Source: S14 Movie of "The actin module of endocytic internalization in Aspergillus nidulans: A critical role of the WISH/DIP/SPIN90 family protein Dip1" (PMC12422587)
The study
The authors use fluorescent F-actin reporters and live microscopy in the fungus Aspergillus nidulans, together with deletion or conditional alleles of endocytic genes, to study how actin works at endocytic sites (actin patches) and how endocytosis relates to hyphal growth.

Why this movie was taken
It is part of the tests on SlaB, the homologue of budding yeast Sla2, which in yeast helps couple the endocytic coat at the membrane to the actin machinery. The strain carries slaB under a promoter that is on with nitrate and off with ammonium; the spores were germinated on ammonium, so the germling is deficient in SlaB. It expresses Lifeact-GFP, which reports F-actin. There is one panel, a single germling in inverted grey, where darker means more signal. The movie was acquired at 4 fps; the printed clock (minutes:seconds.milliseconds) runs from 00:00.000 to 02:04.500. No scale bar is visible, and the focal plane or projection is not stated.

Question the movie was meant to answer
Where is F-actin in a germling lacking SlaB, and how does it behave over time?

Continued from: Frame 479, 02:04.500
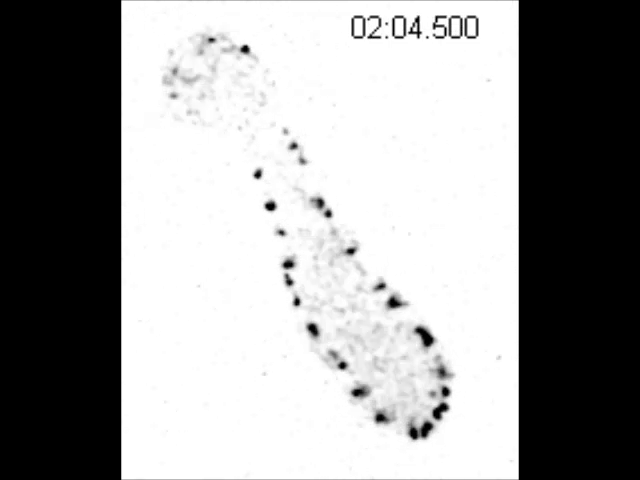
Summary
In a growing *Aspergillus* hypha, endocytosis behind the apex retrieves membrane delivered there by secretion. Brief F-actin bursts help bend the membrane inward, and in yeast Sla2 links them to the coat. This SlaB-deficient germling still assembles F-actin, mainly as cortical foci along the neck and crowded around the broad, presumed growing end (00:00). The main abnormality is persistence: foci present at a given moment are typically followed for about 25 s, and several neck, flank and apical sites carry F-actin for the whole two minutes. Patches in this study's wild-type hyphae, followed the same way, typically last 6–7 s and never more than 20 s. Some anchored foci extend and lose tapering tails (about 00:31–00:34, 00:55–01:01, 01:12–01:17, 01:51–01:53), probably polymerisation continuing at sites that do not internalise. Many strands and rods instead resolve into neighbouring foci (01:23.75, 01:45.5). Inward departures are few and ambiguous (00:38–00:47, 02:02.5). Foci and strands still come and go in the spore. The pole does not measurably advance, whereas a wild-type hypha in this study extends by roughly 0.6 hyphal widths in the same time; germlings normally grow more slowly, so the comparison is only indicative.

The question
Location is answered clearly for this cell in the imaged plane or projection. Most F-actin is cortical, along the neck and around the broad end including its extremity, with fewer, changeable foci in the spore and weak cytoplasmic signal (00:00, 01:01.25, 02:04.5). Apical patches alone need not be a defect, since germlings of *Neurospora crassa* carry an apical cap before they form a collar [PMC12387980]. Behaviour is answered fairly well: many sites are long-lived and fixed while their F-actin fluctuates, fuses, separates and sometimes forms short tails, best seen at 00:55–01:01 and 01:12–01:17. Sustained, moving comets are not evident. Persistence fits actin uncoupled from internalisation, and in other work repressing slaB blocks uptake of the transporter UapA [PMC5338921]. One germling compared with wild-type hyphae, and no membrane marker, cannot show by itself that SlaB loss causes the persistence or that endocytosis fails at these sites.

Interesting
1. An isolated flank focus never loses its F-actin in two minutes, while some neck foci disappear within about a second after long stays (00:18). Some sites may be stalled for good and others able to reset. The persistence is sure, its cause is not: one patch with exchanging actin, or overlapping patches at a hotspot. Two-colour imaging with a coat protein, plus photobleaching, would separate these.

2. Crowded actin around the broad end favours one side of its extremity; the other side is sparser, although it gains a focus by 02:04.5. The bias could mark a tilted or wandering polarity axis. I am moderately sure of the asymmetry, and its meaning is a guess. Full z-stacks with a secretory-vesicle or polarity marker, followed through hours of growth, would test it.

3. Short actin rods travel along the cortex between spore and neck in both directions: one leaves a fixed neck focus and reaches the spore (01:47–01:51), and another goes back into the neck (01:53–01:57). They resemble the moving 'worms' filmed in other hyphae in this study, so that behaviour probably does not need SlaB. I am fairly sure of the movement, less of the identity. Imaging formin or Arp2/3 inhibition, with tropomyosin labelling, would help.

